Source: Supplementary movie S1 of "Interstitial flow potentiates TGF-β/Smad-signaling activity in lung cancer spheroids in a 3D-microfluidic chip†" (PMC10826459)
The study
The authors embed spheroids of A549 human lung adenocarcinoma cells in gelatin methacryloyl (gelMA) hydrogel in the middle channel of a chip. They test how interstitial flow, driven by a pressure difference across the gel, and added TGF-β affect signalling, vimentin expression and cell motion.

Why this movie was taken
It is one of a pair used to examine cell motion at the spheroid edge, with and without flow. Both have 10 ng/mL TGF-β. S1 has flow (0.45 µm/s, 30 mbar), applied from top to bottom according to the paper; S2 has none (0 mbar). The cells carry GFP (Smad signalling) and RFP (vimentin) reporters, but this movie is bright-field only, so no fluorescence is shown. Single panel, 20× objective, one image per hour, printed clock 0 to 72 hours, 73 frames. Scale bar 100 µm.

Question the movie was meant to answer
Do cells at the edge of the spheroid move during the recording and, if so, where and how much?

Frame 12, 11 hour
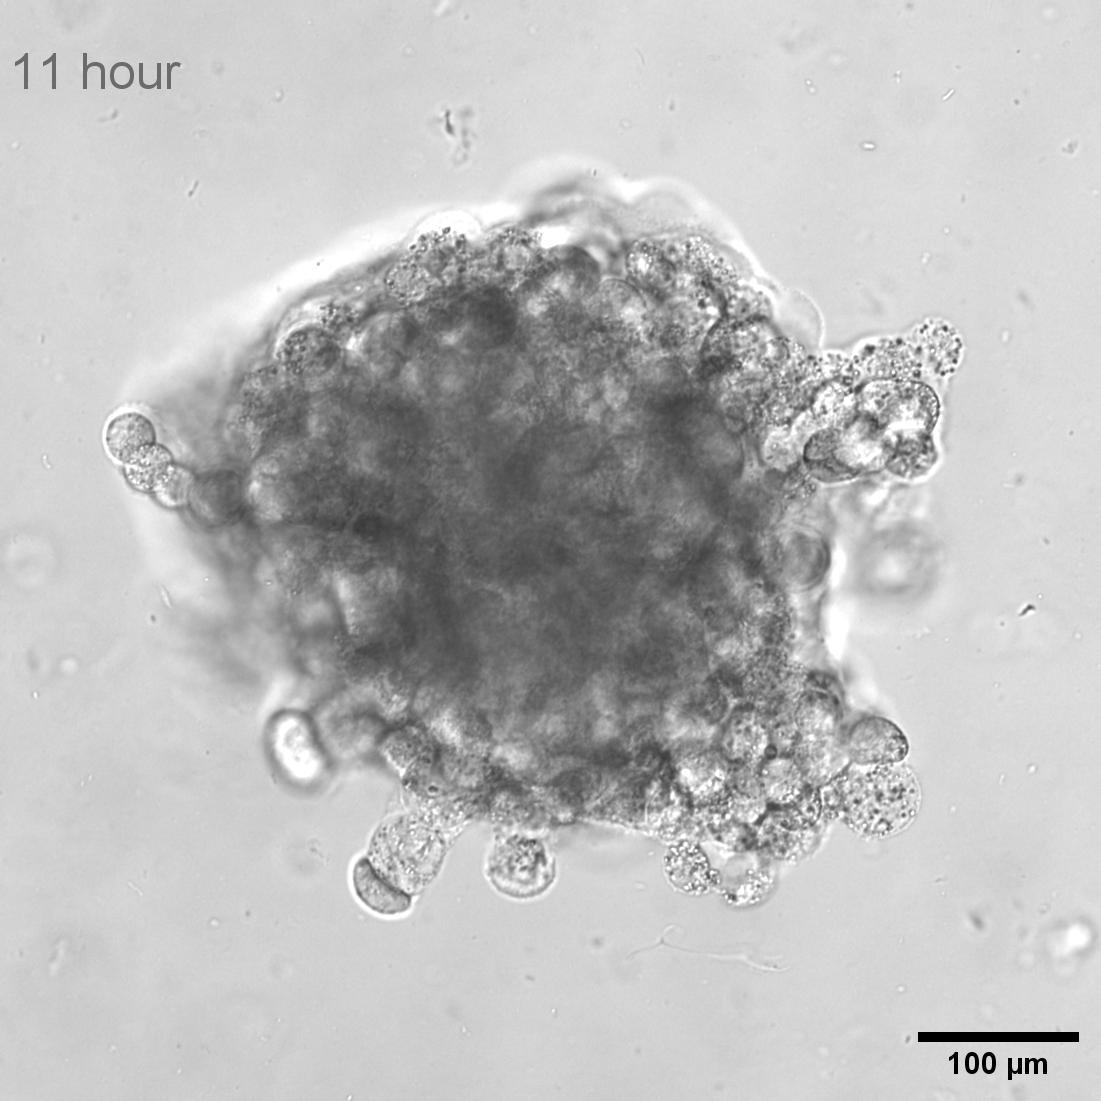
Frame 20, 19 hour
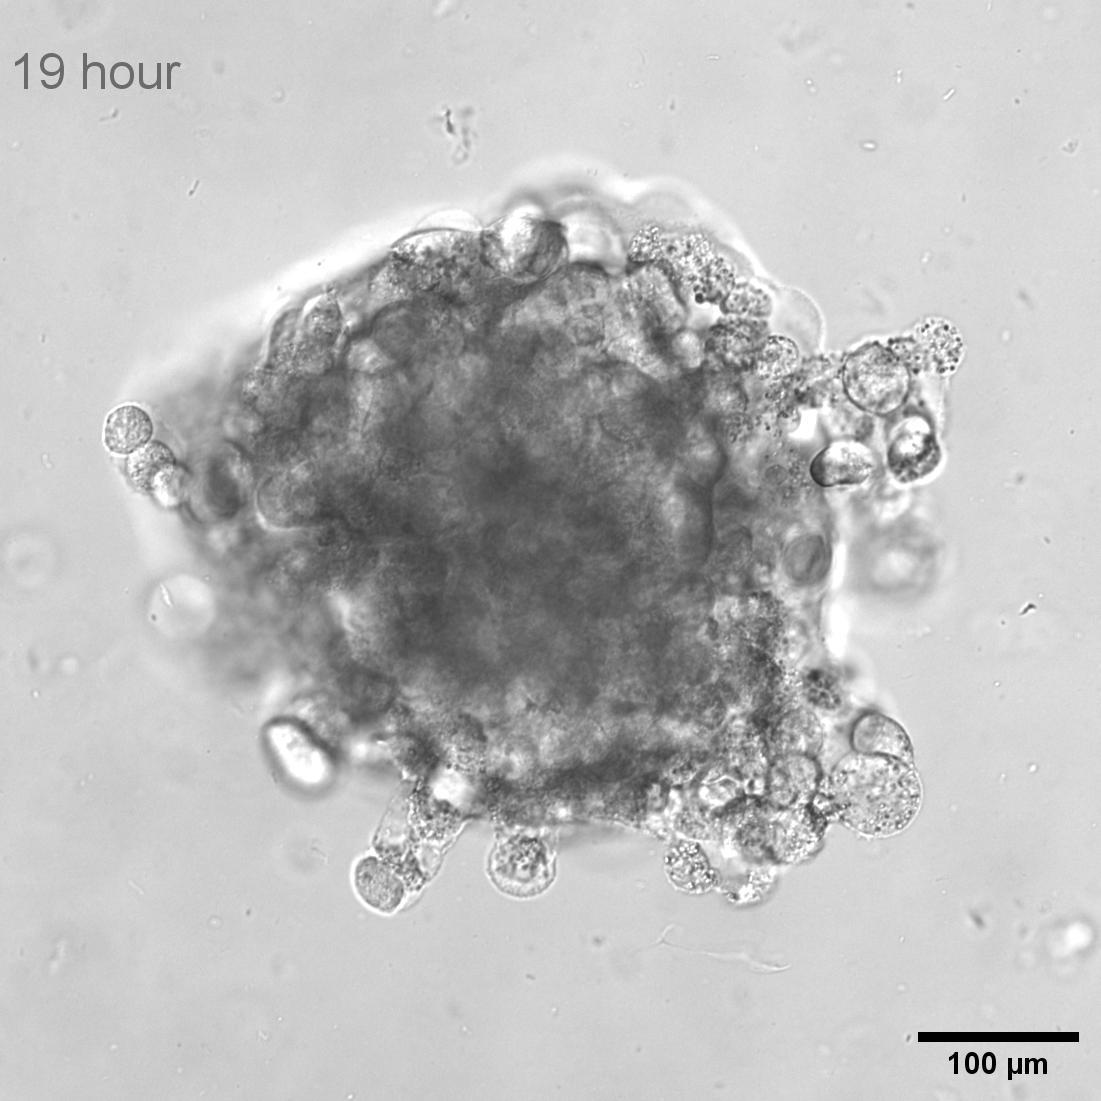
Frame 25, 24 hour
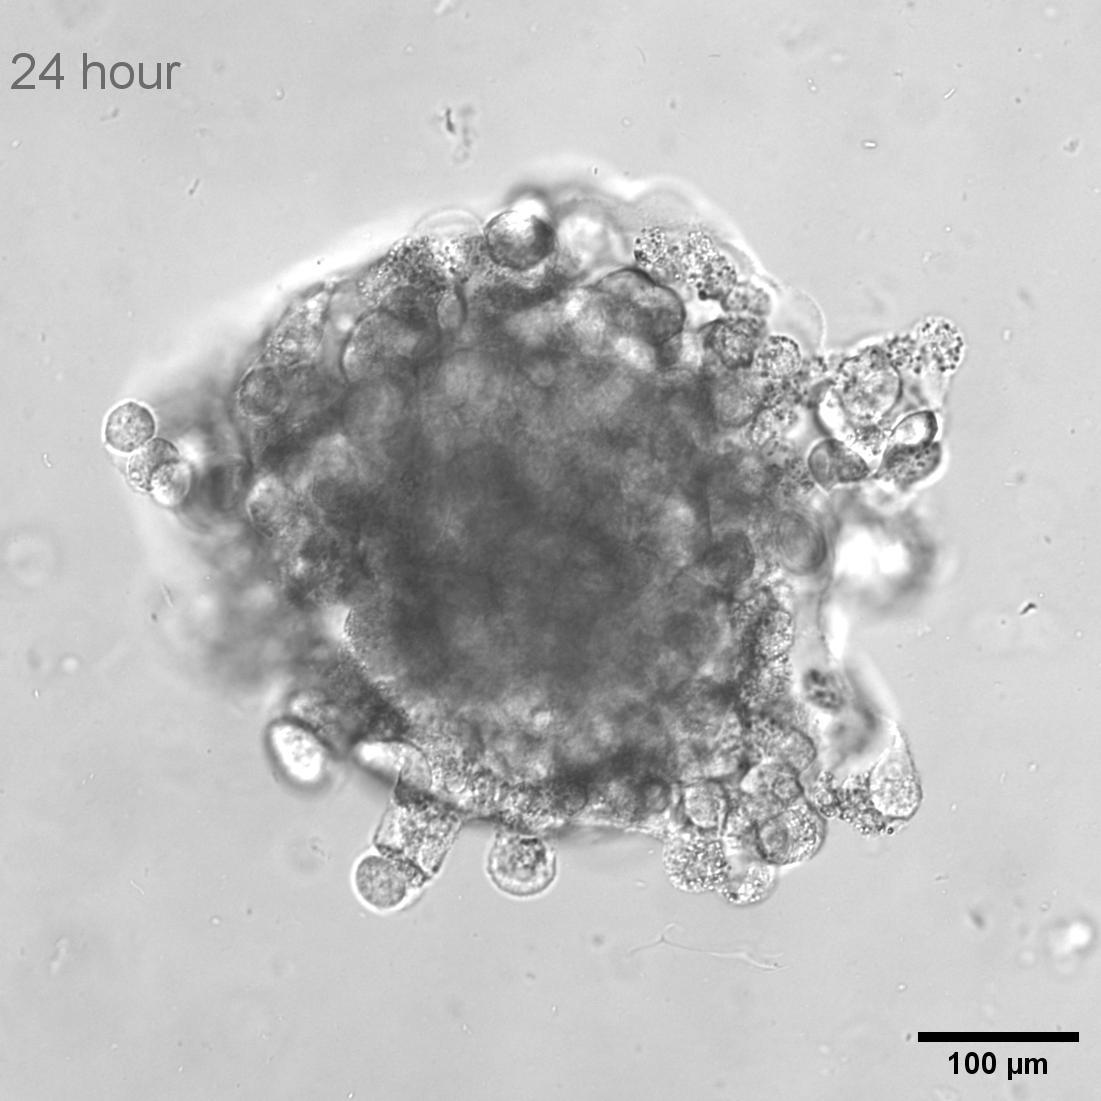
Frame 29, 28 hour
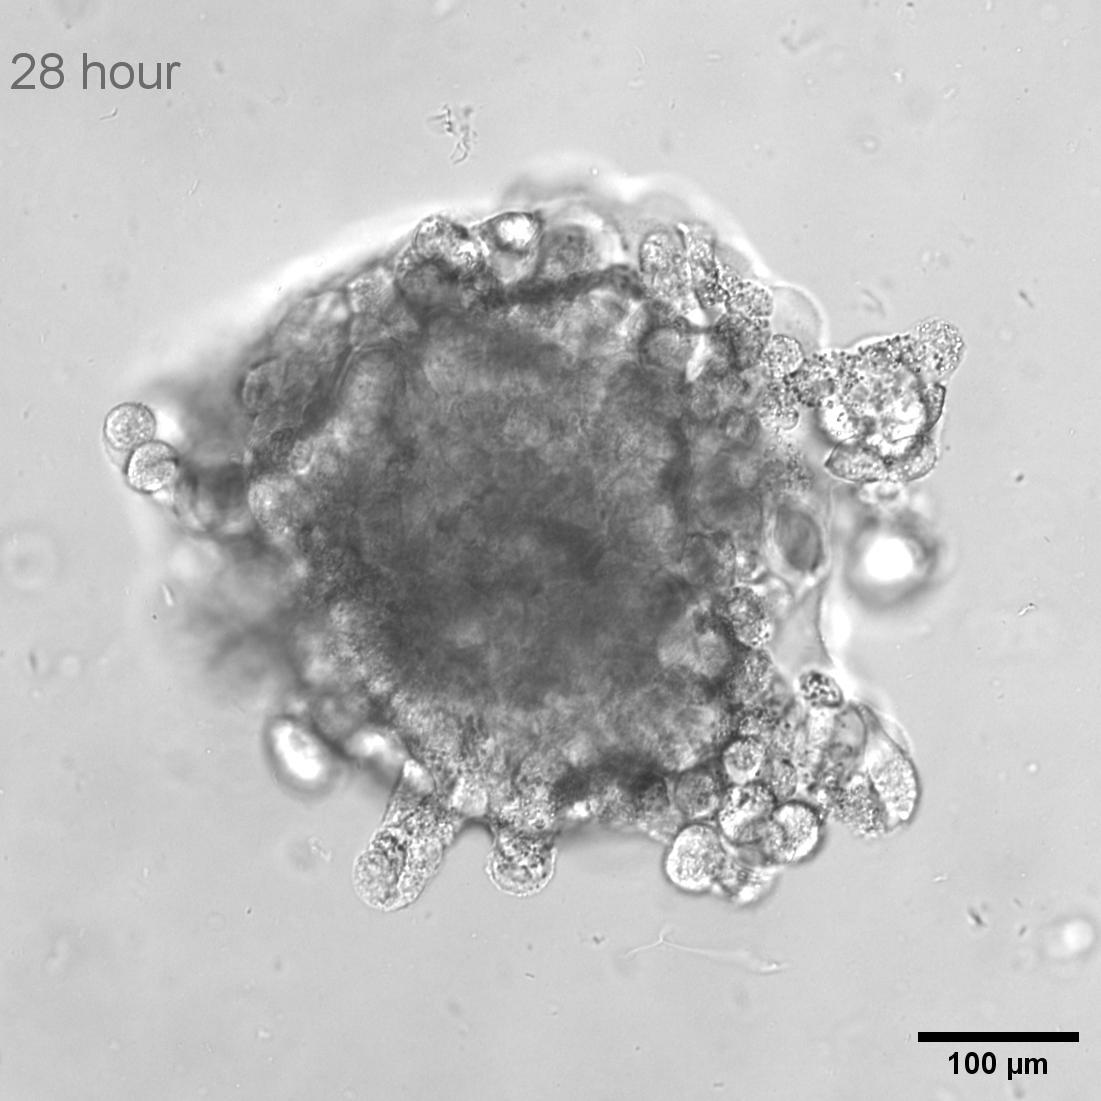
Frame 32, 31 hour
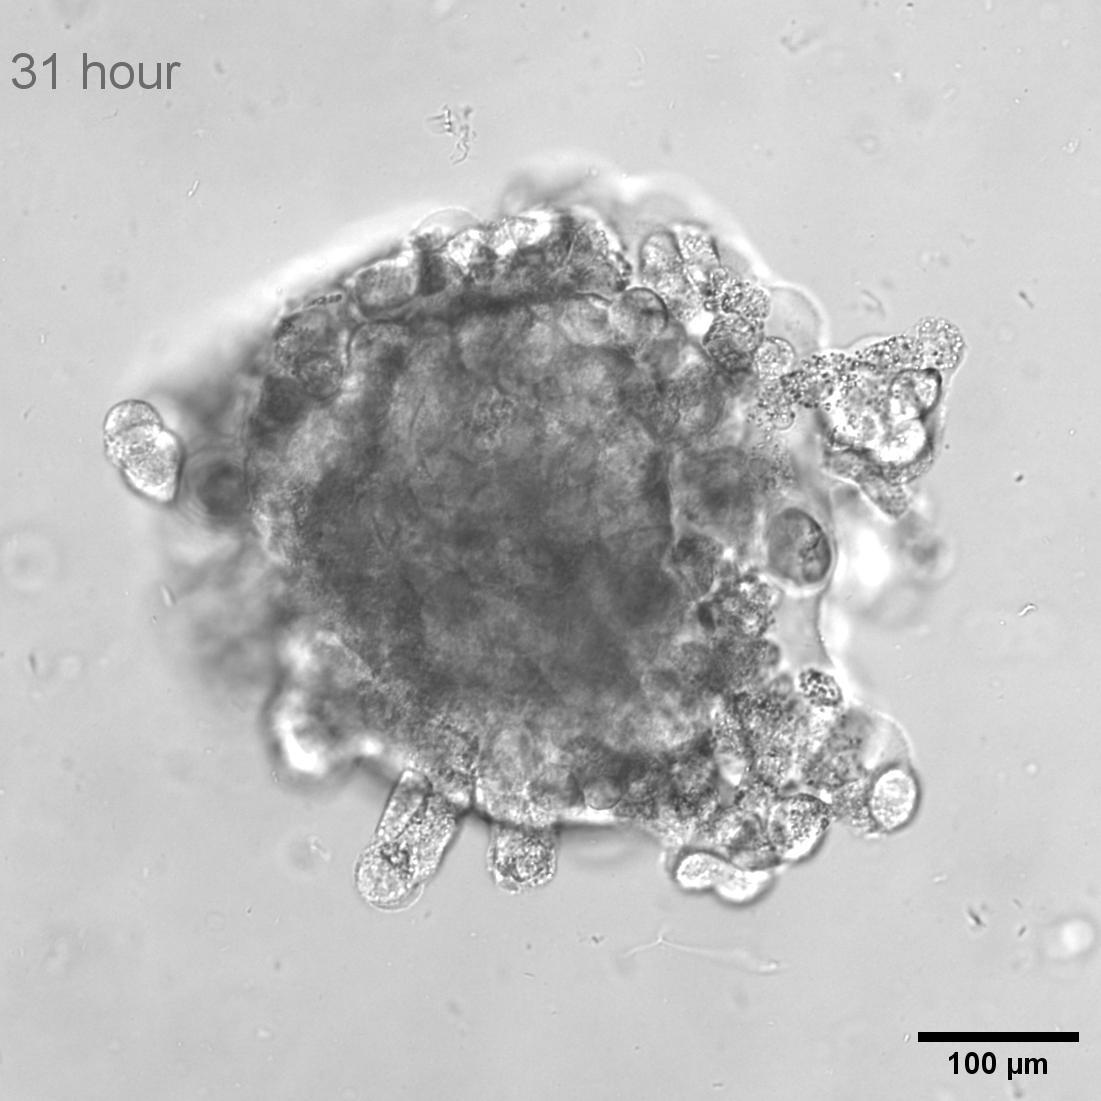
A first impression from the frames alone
Granular, nearly still rim sites become active and smooth after about a day. Seen: from about 4 h several rim sites keep a fixed granular pattern. From about 22 to 35 h they start changing one after another, and by 39-45 h the rim is mostly smooth and continuous. Inference: this could be recovery from embedding stress, replacement of inert cells by viable cells from inside, or a slow transcriptional response. A smoother, more continuous edge after 1-2 days in TGF-β is unexpected if EMT is supposed to loosen and scatter edge cells. Nearby sites wake within hours of each other, so a spreading or shared cue is possible. Focus drift cannot be ruled out as a contributor to the smoothness, but does not explain pockets refilling.

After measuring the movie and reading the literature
Still, granular edge cells give way to active ones
On the edge of one gel-embedded lung cancer cluster, some granular and motionless spots lose their fixed pattern after about a day, and at two of six spots smooth, moving cells could be seen pushing the granular material aside within nearly the same outline.

No death dye, z-stack or movie without TGF-beta exists here, so cell death and cause remain untested.

The first reader saw granular, nearly still sites on the rim of an A549 spheroid that later become active and smooth. Long stillness is real at three of six sites: the middle lower bulge, the corner pocket pair and the lobe tip. The bulge keeps its pattern from hour to hour (correlation 0.89-0.99 from 4 to 26 h) and then loses it for good; the left pocket loses its pattern at 22-23 h. Across 236 sharp rim tiles, the stable share falls from 39% at 10-18 h to 2% at 36-42 h.

Other details fail. The column has a smooth cap from 2 h and rearranges at 13-15 h. The large corner bulge is never still. The mid bulge is active but still granular at 45 h. The microscope refocused at 27-28 h: a static filament shows the step and looks as before at 37-38 h. The lobe tip's change at 28 h is mostly focus; its granular ball lasts to 42 h and is taken over at 43-45 h. The mid bulge does not regain its pattern, so its change stands.

What happens biologically is seen clearly at two of six sites. At the corner bulge and lobe tip, smooth, shape-changing cells squeeze granular bodies aside in the same pocket. The left chain is a probable third. At the mid bulge and pocket pair no arriving cell could be followed, and granules spread or stir in place, which fits recovery of the same cells equally well. Median outline shifts at the six sites are -5.3 to +2.6 um at 45 h and -7.1 to +3.1 um at 60 h, though the lower-left flank may move outward.

The granular bodies may be dead; photocrosslinking damage is one possible cause. Against it, the no-flow spheroid, with presumably the same gel treatment, has few still sites (12 of 192 tiles), and other GelMA work reports viable cells.

A smoother edge does not require flow: S2 rounds up too. With one spheroid per condition, neither flow nor TGF-beta can be named. Onsets from about 11 to 44 h argue against one synchronous cue.

The paper maps total rim motion (Fig. 4C) and links it to invasion. Clearance of dead cells by neighbours is known. What remains is a local caution: this motion map can include refilling of existing pockets.

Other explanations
1. Recovery or reactivation of the same granular cells: about 25% as the main process. For: mid bulge and left pocket, 2 of 6 sites. Against: visible displacement at corner bulge and lobe tip.
2. Focus drift: about 5% as a full account. It explains the shared 27-28 h step and the false lobe-tip onset; autofocus by best contrast is in Methods. It cannot explain changes before 27 h or the mid bulge's lost pattern when focus returns.
3. Slow TGF-beta response or a shared cue setting the time: about 10%. The reporter rises over tens of hours (Fig. 2C). Against: onsets span about 11-44 h and one takeover is under way by 2-4 h; untestable without a no-TGF-beta movie.
4. Flow-specific effect: about 10%. More still tiles in S1, but smoothing is at least as strong in S2; one spheroid each.
5. Division or movement of living cells already hidden out of plane: cannot be excluded without z-stacks, and may overlap with the best explanation.
6. Uptake of granular remains by neighbours: possible at the lobe tip and left pocket; not resolved in bright field.

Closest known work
Nearest on mechanism, PMC6695441 (opened, passages): living cells engulf necrotic cells of the same line, and it cites the same in cancer cells. Same: living cells deal with inert neighbours. Different: dispersed normal cells; engulfment shown with dyes.
PMC10826459 (source, opened): same movie; total rim motion reported, not its timing or the displacement.
PMC7408440 (opened, passages): LAP plus light is cytotoxic; monolayers, longer 405 nm exposure.
PMC7295764 (opened, passages): breast spheroids under interstitial flow in collagen enlarge and disperse, with about 14 h delay in one case; here the outline stays mostly in place.
PMC6109049 (search abstract only): TGF-beta and collagen density in H1299 spheroid invasion.
Left as new: only the local description, 2 of 6 sites in one spheroid, of smooth cells displacing inert granular bodies inside nearly unchanged gel pockets. Four searches for this found no direct match.

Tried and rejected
The first template match lacked drift correction (filament drifts up to about 14 px) and was repeated with it. The first rim-tile count included featureless out-of-focus halo and was replaced. The upper background mark was rejected as a static reference. S1-S2 motility comparison was rejected: S2 rim correlation is in fact lower than S1's after 24 h (0.21-0.26 against 0.27-0.41), opposite to the paper's ranking, but S2 background noise rises from about 1.3 to 2.0 (one sampled frame 5.1) and even static S2 debris falls below 0.6 in many hours. My earlier wording that living cells mainly refill the pockets was narrowed: it is seen at 2 of 6 sites, with 2 sites fitting recovery equally well.

